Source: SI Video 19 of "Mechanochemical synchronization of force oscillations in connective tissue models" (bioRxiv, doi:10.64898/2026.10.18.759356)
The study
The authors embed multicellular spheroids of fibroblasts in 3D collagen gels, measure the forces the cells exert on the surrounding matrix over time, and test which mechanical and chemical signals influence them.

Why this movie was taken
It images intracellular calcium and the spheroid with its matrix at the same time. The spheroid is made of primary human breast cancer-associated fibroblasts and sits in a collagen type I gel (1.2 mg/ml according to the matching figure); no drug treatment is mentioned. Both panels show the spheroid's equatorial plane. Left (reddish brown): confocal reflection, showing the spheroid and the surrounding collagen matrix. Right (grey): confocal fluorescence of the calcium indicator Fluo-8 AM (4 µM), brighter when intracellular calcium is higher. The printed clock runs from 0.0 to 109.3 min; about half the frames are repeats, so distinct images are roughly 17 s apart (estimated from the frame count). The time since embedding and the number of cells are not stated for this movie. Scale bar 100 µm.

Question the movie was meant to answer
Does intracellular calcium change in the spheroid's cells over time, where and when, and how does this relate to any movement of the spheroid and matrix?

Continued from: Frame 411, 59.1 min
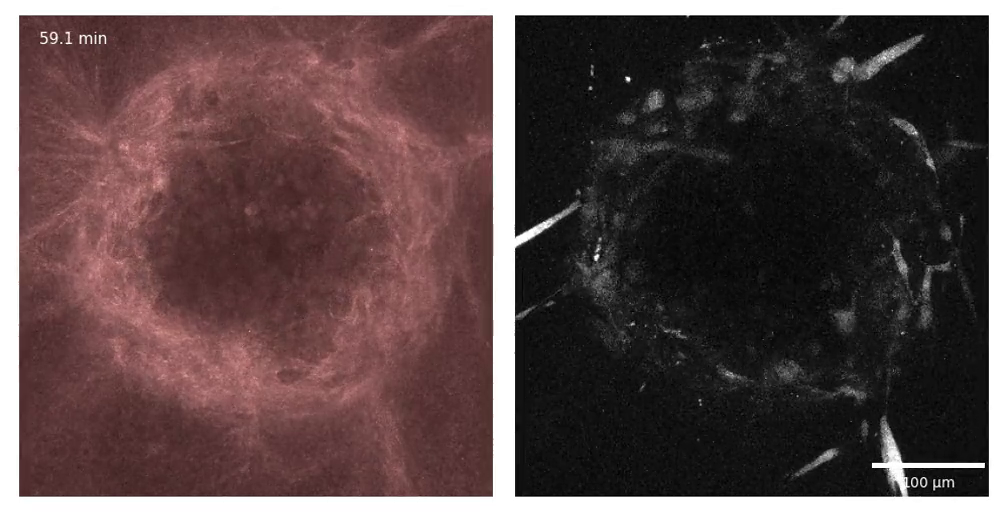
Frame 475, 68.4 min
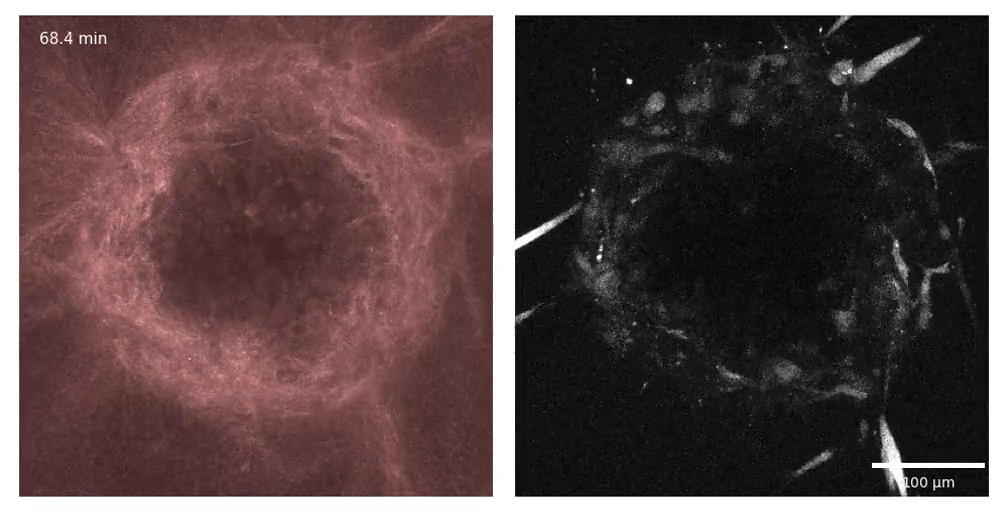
The spheroid completes its second release and starts to pull the gel back. Outward movement ends at about 60 to 61 min, after a total of nearly 4 µm, and from about 62 min collagen on all sides creeps inward at roughly 0.25 µm/min, as it did after the first release. The core follows, from a peak near 189 µm to about 181 µm, and the upper-right outlying cells return inward by about 3 µm. Two nearly identical cycles about 33 min apart, each a fast loss of hold and a slow recovery, show that the fibroblasts rebuild traction in a repeatable way, again at near-resting calcium.

The only abrupt calcium-like event is a single-sample flare in the lower-left outlying cell at 59.4 min. By 66.9 to 68.4 min a faint segment returns at the upper-left inner shell, where the spindle cell had vanished, and Fluo-8 strengthens modestly along the left flank and lower shell. These cells reappear as the core narrows, which favours the tightening spheroid bringing them back into the section over a calcium rise.

The rounded cell beside the upper-right outlying cell gains a small bright spot from 66.9 min; a local calcium rise or dye held in an organelle could cause it.

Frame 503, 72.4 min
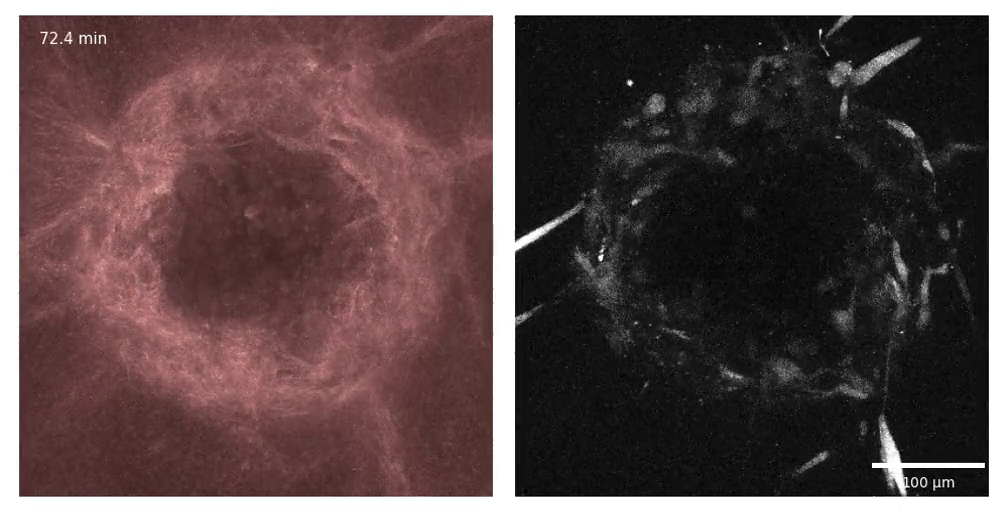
The fibroblasts keep pulling the gel in, without any multi-cell calcium burst. Collagen converges by about 0.8 µm in 4 min and the core narrows from about 181 to 174 µm; the upper-right outlying cells are carried inward by just over 1 µm. As in the recovery after the first release, tension is rebuilt at near-resting calcium, and more of the upper-left spindle cell and of cell bodies along the right inner flank and lower shell returns to view as the spheroid tightens.

The small outlying cell below the spheroid fires alone. Its Fluo-8 roughly doubles along its whole length at 71.2 min, is already falling at 71.5 min and is back by 71.8 min, while its position and its surroundings hold steady. This brief whole-cell pulse fits calcium release or entry followed by pumping, and no shell cell responds, so an isolated invading cell can signal without recruiting the spheroid.

In the upper-left spindle cell a compact spot at the lower end is bright from about 69.8 to 71.5 min and has faded by 72.4 min. A spot appeared there around 44 to 54 min too, also late in a recovery, so a dye-rich feature crossing the focal plane is likely, though a local calcium rise remains possible.

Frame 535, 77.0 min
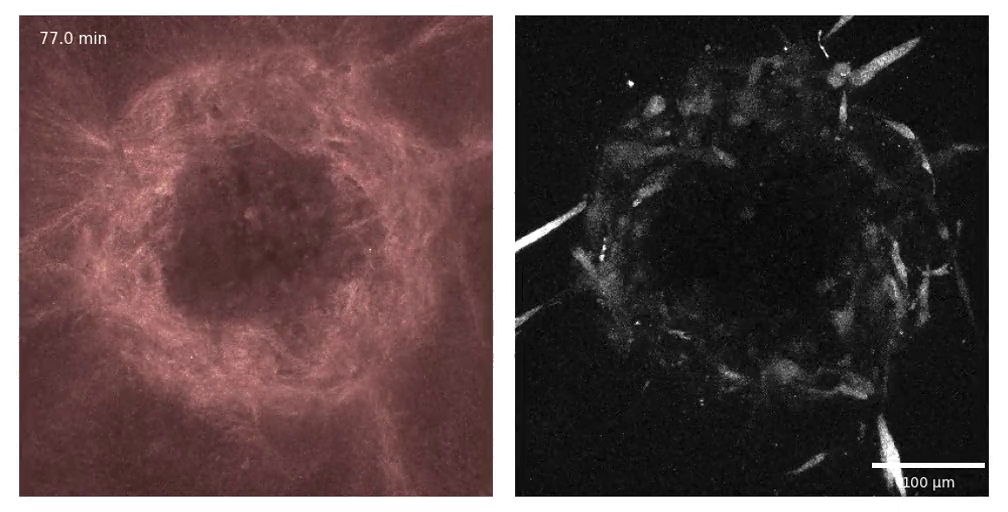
The spheroid is still tightening, slowly, and its fibroblasts fire no coordinated calcium transient. Collagen on all sides moves inward by about 0.6 µm in under 5 min and the shell by somewhat more, while the core narrows from about 174 to 168 µm. The upper-right outlying cells and the left-flank process move inward by 1 to 2 µm. Convergence from opposite sides fits continued actomyosin traction at near-resting calcium, slowing as the gel resists more.

With this tightening the straight fibre along the upper rim fades, the upper-left spindle cell becomes somewhat fuller in Fluo-8 and the process beneath the upper-right outlying cell becomes clearer. Meanwhile the thin process linking the lower-right outlying cell to the shell dims. These gradual, mixed changes fit cells returning to the section better than calcium release.

The small bright granules at the left flank persist throughout, only slightly weaker by the end. That persistence suits dye held in organelles or debris better than a calcium pulse.

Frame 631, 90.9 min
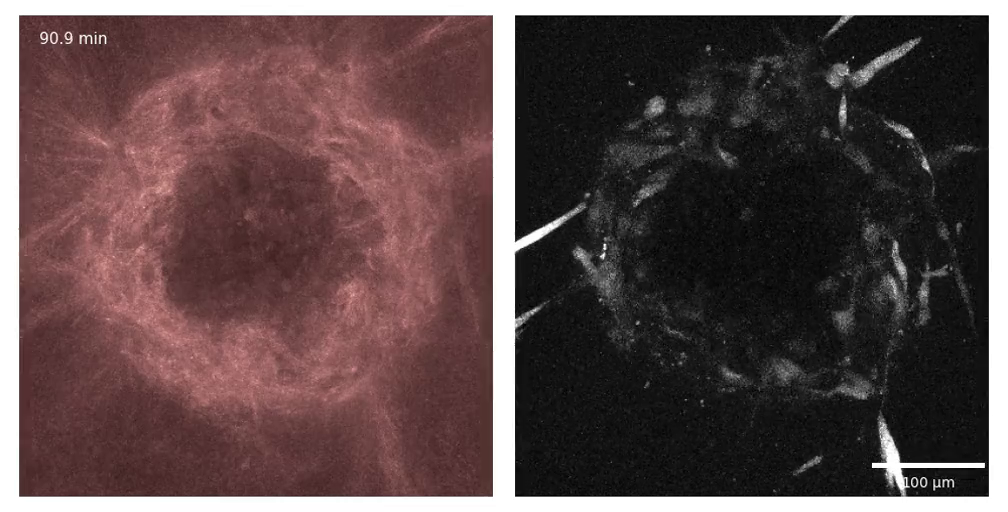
One fibroblast in the lower-left inner shell enters the longest calcium-like elevation so far, and the spheroid makes a small, third release of its gel. The cell's Fluo-8 jumps within one sample at 77.9 min, climbs to a plateau by about 81 min, holds it, and drops to baseline between 87.7 and 88.2 min. Ten minutes of unbroken signal is not repeated pulsing: it suggests sustained calcium entry or an injured cell overloaded with calcium. The abrupt end could be rapid clearance or loss of dye through a broken membrane. Neighbouring cells stay nearly steady.

Inward pull stops at about 78.5 min; collagen then moves outward on all sides by about 1 µm until 81 to 82 min, before creeping inward again, and the core widens only from about 165 to 170 µm. No multi-cell burst like those near 20 and 53 min is seen, so calcium activity across the imaged shell is not needed for every release. It began about a minute after the lower-left cell lit up; that cell may have contributed, but so may cells outside this plane.

At 88.2 min the cell at the lower-right shell edge fires a single-sample pulse, as it did at 57.4 min, without a resolvable mechanical response.

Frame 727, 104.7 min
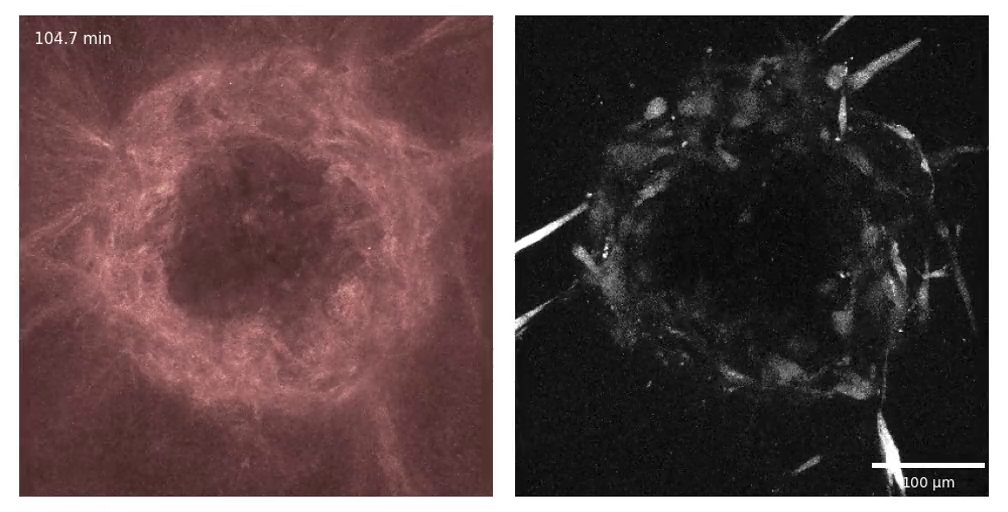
The fibroblasts hold a quiet calcium state, with no multi-cell burst and at most faint flickers in single cells. The lower-left inner cell that was bright until about 87.7 min does not fire again, which leaves both ordinary calcium clearance and damage with dye loss possible.

The spheroid keeps tightening, ever more slowly. Collagen outside it converges by about 0.7 µm and the shell by about 1 µm over 14 min, mostly before 100 min, while the core narrows from about 166 to 163 µm. Traction is approaching balance with the gel's resistance, and no release interrupts it.

The main change in Fluo-8 is a gradual gain of tiny bright granules, including one pair at the right inner shell margin by 104.7 min, while the surrounding cell bodies stay steady or brighten slowly. Calcium indicators of this type often accumulate in organelles during long recordings, so trapped dye or debris is likelier than local signalling. The slender upper-right flank cell thins toward its lower end, through retraction or loss of focus.

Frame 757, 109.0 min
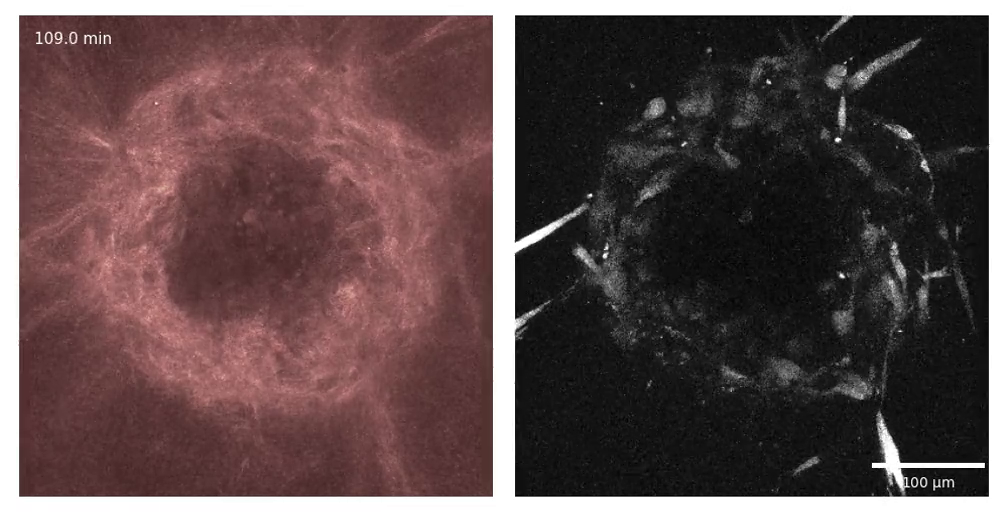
The fibroblasts stay calcium-quiet to nearly the end of the movie, with no multi-cell burst and no clear single-cell pulse, although very brief pulses could still escape. Shell and outlying cells keep nearly steady Fluo-8, and the lower-left inner cell that dimmed near 88 min does not fire again, leaving its recovery or damage unresolved.

Only tiny granules change: one at the tip of the process beneath the rounded upper-right cell strengthens modestly and persists while the process itself stays steady, suiting trapped dye better than signalling.

The gel has almost stopped moving, shifting by no more than about 0.1 to 0.2 µm, and the core margin holds its position. The spheroid is therefore close to its tightest state in the movie, with traction and gel resistance nearly balanced. Inward tightening has always run at near-resting calcium here, probably on sustained actomyosin tension, perhaps maintained by Rho–ROCK signalling, which this movie does not test. The multi-cell bursts instead came with releases, and their absence now fits the absence of a new one.

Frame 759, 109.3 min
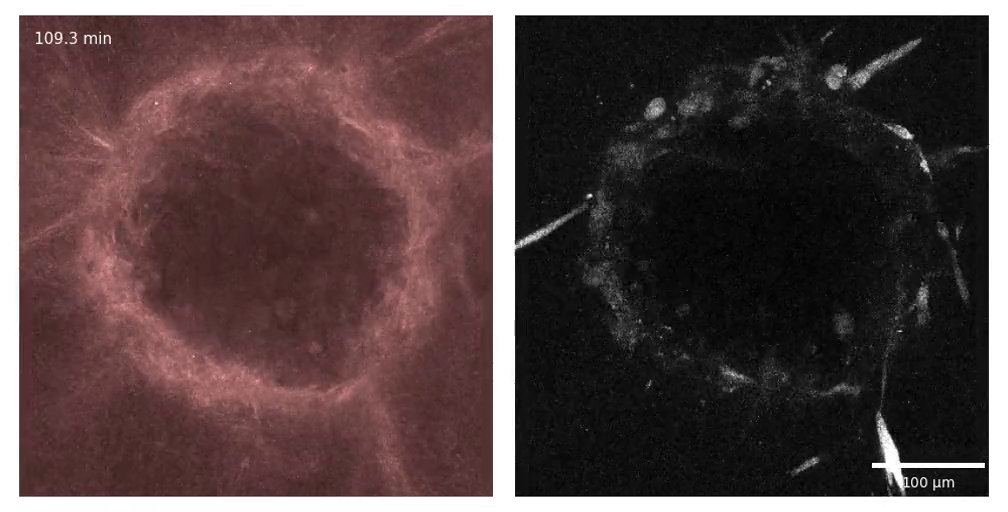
The spheroid is now sectioned at a clearly different depth, and its fibroblasts have probably neither relaxed nor changed their calcium together. In about 17 s the weakly reflecting core appears to widen from about 163 to 225 µm, while the outer edge of the shell, the surrounding collagen and most outlying cells do not move outward at all. In the true releases near 20 and 53 min the gel and the upper-right outlying cells travelled outward by 4 to 7 µm over minutes, so a sudden wider core without that recoil points to a different plane through the curved shell, nearer its widest level.

Fluo-8 fits this: the upper-left spindle cell, the right inner cells and the process beneath the rounded upper-right cell disappear together, and the left outlying cell thins while the lower-right one stays bright. Because outlying cells change too, a focus step is likelier than vertical movement of the spheroid alone. Calcium cannot be compared across this jump.

The jump also shows that core width depends on the section, so the 170 µm in the first note described one section and not the core's full width. Outward movement of the gel is the safer sign of relaxation.

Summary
Cancer-associated fibroblasts pull on collagen through actomyosin and integrins. Here a fibrous shell, probably compacted collagen and cells, surrounds a weakly reflecting core, and radial strands and spindle cells extend into the gel. The spheroid does not simply pull: it cycles. Slow inward creep is broken by three releases in which collagen on all sides moves outward, by about 4 to 5 µm from 19 to 28 min, nearly 4 µm from 52.5 to 61 min and 1 µm from 78.7 to 82 min. Each is followed by slow recovery, over more than 20 min after the two large ones.

The two large releases each begin with a multi-cell calcium burst in the shell (19.6 to 21.1 min and 52.8 to 54.5 min). Both start at the top and upper left and pass to the flanks, with several of the same cells firing; in the first the lower edge follows. Recoil continues for minutes after calcium has fallen. The third release shows no such burst. Single cells also pulse alone (44.7, 49.0, 57.4, 59.4, 71.2, 88.2 min), and one lower-left cell stays bright from 77.9 to about 88 min. The core widens and narrows with the first two cycles, by more than the gel moves, so the visible section changes too; the sudden widening at 109.3 min has no outward gel movement and is best explained by a focus step.

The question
Yes: calcium changes over time, mainly in shell cells, in two brief bursts about 33 min apart that run around the visible shell within 1 to 2 min, at a few micrometres per second on the left side. Both coincide with a reversal from inward pull to outward recoil, so calcium activity is linked to release of tension, while tightening proceeds at near-resting calcium. No extra contraction is resolved before the recoil. The onsets lie within about a minute, and in the first cycle slight outward creep precedes the burst, so cause and effect are open. Another spheroid in this study shows the same sawtooth of sudden outward jumps and slow inward recovery, which supports a real force cycle. The limits are one untreated spheroid, one plane, a single-wavelength dye, an unreadable core and 17 s sampling.

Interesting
1. Calcium bursts coincide with release, not tightening. In cultured myofibroblasts calcium peaks are followed by small contractions [PMC3653915]; calcium can also briefly disassemble cortical actin, though stress fibres are less affected [PMC5140269]. Calcium may end contraction here, or a brief unresolved contraction or peak tension may set off both. I am confident of the coincidence, not of the direction. Calcium chelation, channel blockers or optogenetic calcium entry with faster force imaging would test it.

2. The two bursts follow a similar order around the shell. Gap junctions, ATP or a travelling mechanical release could carry them. I am fairly confident of a spreading order, less of a true wave. Gap-junction block, apyrase and volumetric imaging could separate these.

3. A small release began about a minute after one lower-left cell entered a 10 min elevation, without a burst in this plane. The cell may have been injured and later lost its dye, or the timing may be chance. A death dye, a calcium-insensitive marker and laser injury of single cells would decide.

